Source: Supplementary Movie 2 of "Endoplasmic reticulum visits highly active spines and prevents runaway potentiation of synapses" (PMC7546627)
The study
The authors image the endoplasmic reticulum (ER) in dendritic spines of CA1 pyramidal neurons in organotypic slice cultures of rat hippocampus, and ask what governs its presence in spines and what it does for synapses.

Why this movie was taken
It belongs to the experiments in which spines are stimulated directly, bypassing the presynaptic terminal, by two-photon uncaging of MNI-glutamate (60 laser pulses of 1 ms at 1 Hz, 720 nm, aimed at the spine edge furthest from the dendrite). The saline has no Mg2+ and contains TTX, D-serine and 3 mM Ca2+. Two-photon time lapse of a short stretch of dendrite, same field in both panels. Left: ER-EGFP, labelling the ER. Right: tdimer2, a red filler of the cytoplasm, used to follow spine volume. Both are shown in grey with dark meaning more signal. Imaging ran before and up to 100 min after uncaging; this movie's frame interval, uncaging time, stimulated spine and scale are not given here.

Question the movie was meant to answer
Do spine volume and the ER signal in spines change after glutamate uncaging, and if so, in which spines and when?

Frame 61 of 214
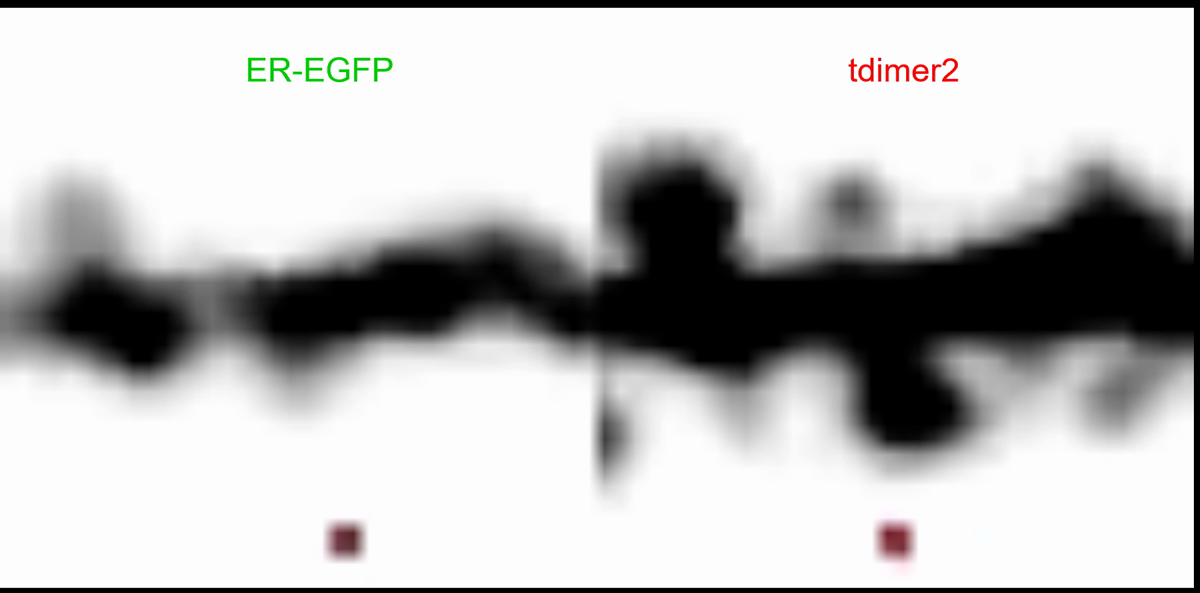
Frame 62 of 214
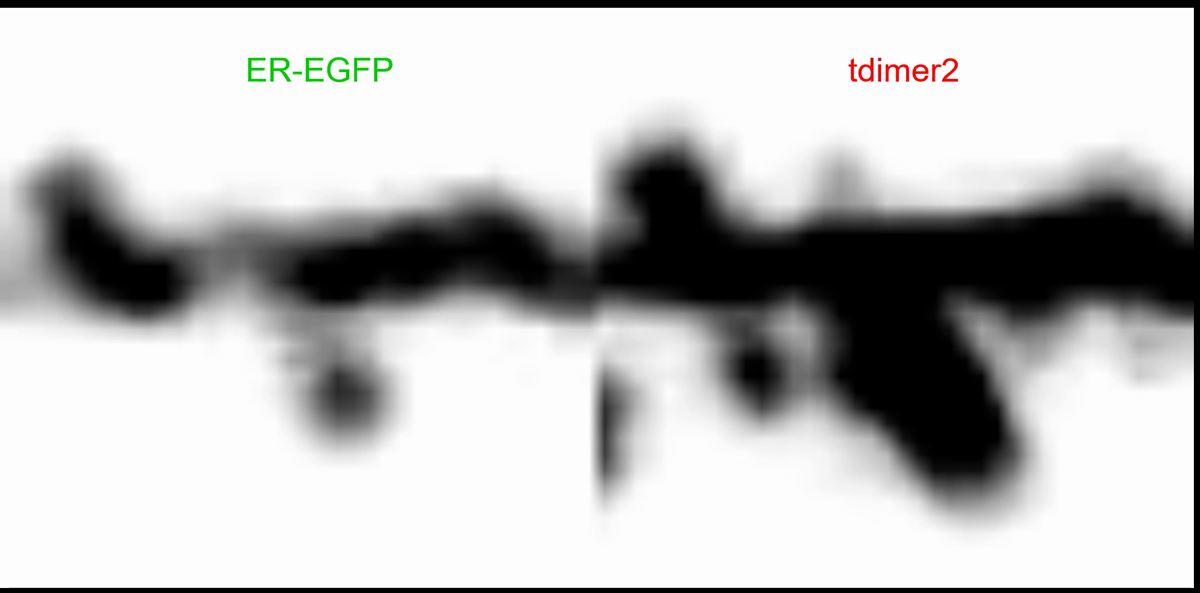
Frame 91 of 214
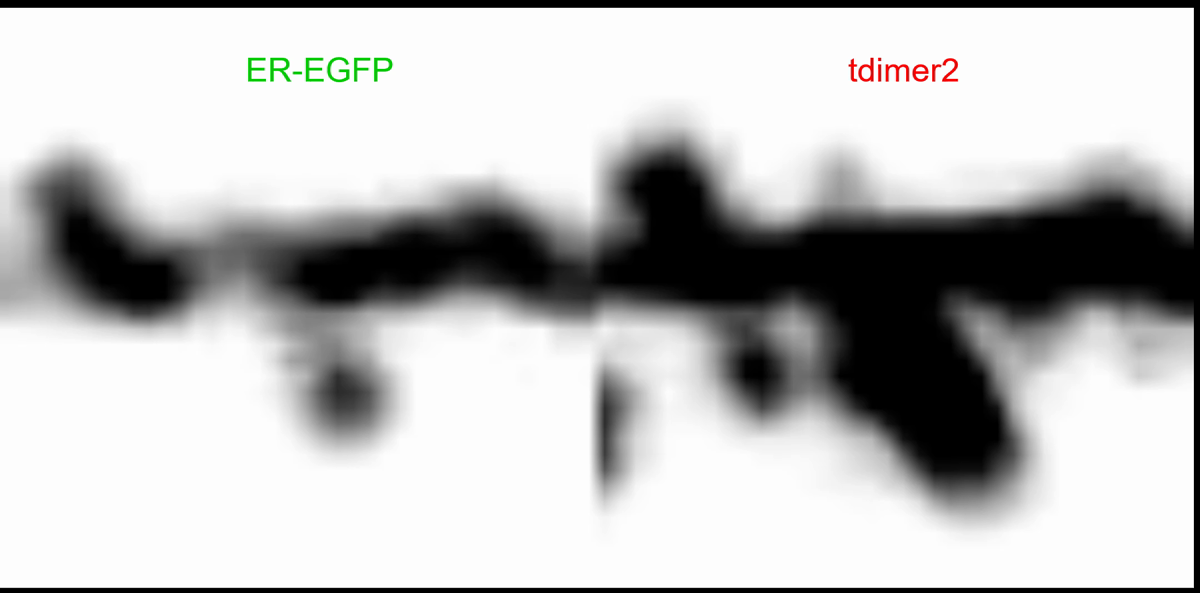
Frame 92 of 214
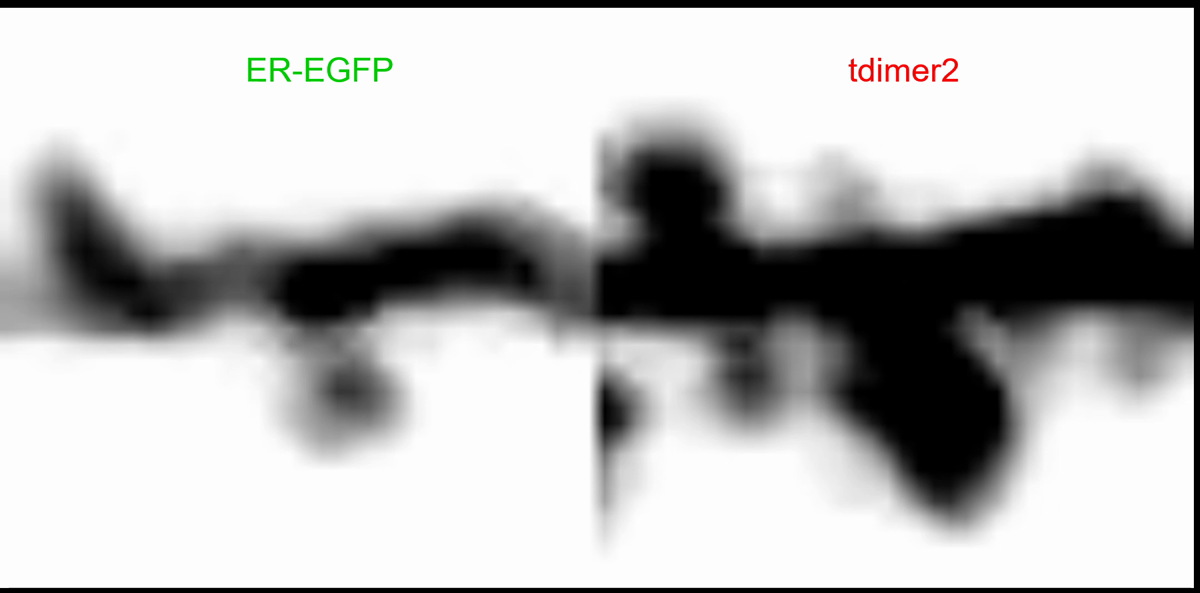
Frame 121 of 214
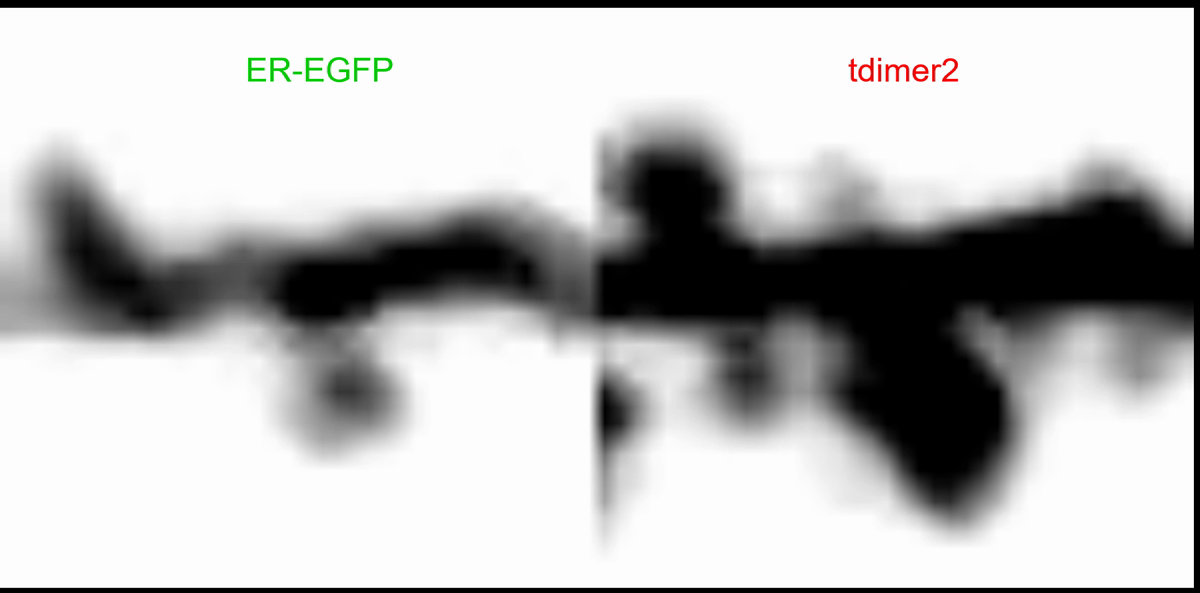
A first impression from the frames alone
One transient ER visit that starts with the swelling and ends before the swelling does. The frames show only a faint basal ER-EGFP stub at frame 61. At frame 62 there is a distinct ER body inside a much enlarged tdimer2 head. ER is still present at 92, is a pale tongue at 123 and a short stub at 153, when the head remains clearly larger than at the marker. Known: strong NMDA receptor activation enlarges spines, and myosin V can pull ER into spines. Inference: the stimulus triggers both responses, but they end by separate mechanisms, so cytoplasmic room alone does not hold ER. One possible use of a short visit is to bring calcium stores in after strong activation and so limit further growth. Neither label tests that.

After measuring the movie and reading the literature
Internal membrane leaves a spine before swelling ends
In one nerve-cell spine given a strong glutamate stimulus, internal membrane entered the swollen head and was gone about three and a half minutes later, slightly before the swelling subsided; the paper already shows and plots this.

When a synapse is driven hard its dendritic spine swells, and a finger of endoplasmic reticulum (ER) may enter. The first reader saw one such visit end before the swelling did. What ends the visit, and what it is for, cannot be tested here: neither other movie has uncaging.

The sequence described is there, in one of one stimulated spine. The movie is seven stills, its last frame repeating the first; six match Fig. 2a at -10 to 5 min. Spine area rises from 10733 pixels to 25999 at time 0, and head ER from 86 to 3243. At 3.5 min ER is 81 while area is 1.49 times its earlier value. Over 200 choices of threshold and region, 29% of the swelling excess and none of the ER excess remained, with the gap above 0.1 in all 200; at 5 min both were near baseline. Shaft ER fell about 4% and another spine's ER rose, so bleaching is unlikely.

Several measurements weaken this. The spine's area differed between its two baseline stills by nearly as much as the residue at 3.5 min (residue 0.69 to 2.31 times that step, by threshold). With the basal stub counted, ER was the slower signal at 2 min, 0.50 of its excess against 0.43 for area. The stills are clipped. In Movie 1, 27 spontaneous visits in 19 spines showed no lasting volume difference after ER left (0.041 +/- 0.036). So the movie alone is weak evidence for a lag.

The paper supplies stronger evidence, and has priority. Fig. 2a shows this spine enlarged without clear head ER at 6.5 and 36 min. Fig. 2d, the mean of eight spines, has ER near baseline and volume about 1.5 times baseline at 22 min. The Discussion says ER was transiently attracted and not stabilised, and that lasting enlargement occurred in spite of ER entry. Limiting potentiation is the paper's own title claim.

The modest inference that, in such stimulated spines, an enlarged head does not by itself hold ER is supported, mainly by the published mean. Separate ending mechanisms are not shown: one fading calcium and actin signal, with ER needing the higher level, would do (inference). Thapsigargin uncouples entry from swelling (Supplementary Fig. 7), and septin 3 changes ER content without volume, but neither concerns exit. Ng et al. couple both to NMDA receptors. Verdict: real sequence, already published, little left as new.

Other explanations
1. Common cause, different threshold: calcium favours myosin V cargo binding and new actin supplies tracks (paper's Discussion); as both fade, ER falls back first. For: joint onset; similar decline to 2 min. Against: nothing here; not tested. About 50%. 
2. Residual area at 3.5 min is ordinary fluctuation and the two decay together in this spine. For: baseline step as large as the residue at 3 of 4 thresholds, about (ratios 1.25, 1.05, 0.69; 2.31 at the fourth); all-ER measure slower than area at 2 min; area near baseline at 5 min. Against: area at 3.5 min exceeds both baselines at every threshold; the published mean separates. About 20% overall, 40% for the movie alone. 
3. Thin ER tubule stays below the display range. For: clipped white background; stub longer at 5 than 3.5 min. Against: no clear head ER at 6.5 or 36 min. About 15%. 
4. Display saturation exaggerates the lag. For: clipping. Against: gap above 0.1 in 200 of 200 choices; authors' 3D, shaft-normalised means separate. About 10%. 
5. Bleaching or focus. Against: shaft ER falls about 4% and another spine's ER rises; authors acquired z-stacks. About 3%. 
6. Chance spontaneous visit. Against: ER entered 8 of 10 spines with structural LTP and, per the paper, never neighbours. About 3%. Rivals overlap, so they need not sum to one.

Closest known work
Nearest: PMC7546627 (opened; the source). Same: this spine, the time course, the mean of 8 spines with ER back near baseline while volume stays up, and the proposed limiting function. Left as new: only an explicit comparison of decay, here from 1 spine; not enough to count as a finding. 
PMC4237958 (opened, passages; Ng et al. 2014): NMDA receptor activity drives rapid growth of spines and their ER over 10 min in cultured neurons. Same: coupling of ER and volume. Differs: two time points, no uncaging, no exit timing. 
PMC12079886 (opened, passages; septin 3, 2025): phosphomimetic septin 3 raises the number of ER-containing spines with no effect on spine volume. Same: ER separable from volume. Differs: dentate granule cells, chronic expression, entry not exit. 
PMC6405867 (search abstract only): spines with smooth ER have larger synapses 2 h after LTP; different time scale.

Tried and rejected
Continuous time: rejected, 7 stills. Bleaching or dimming: rejected. Dependence on threshold or ROI: rejected for the sign of the gap at 3.5 min, not for 2 or 5 min. Residual swelling clearly beyond baseline variation: not upheld, ratios 0.69-2.31. ER faster than volume at 2 min: not upheld when the stub is counted. Panel misalignment: offset near 600 px, residual -24 to +8 px, covered by ROI shifts of +/-20 px, so nearly but not wholly. Same lag in Movie 1: none on average. Literature on ER exit before spine shrinkage: none found in 6 of 10 searches, limited evidence of absence.

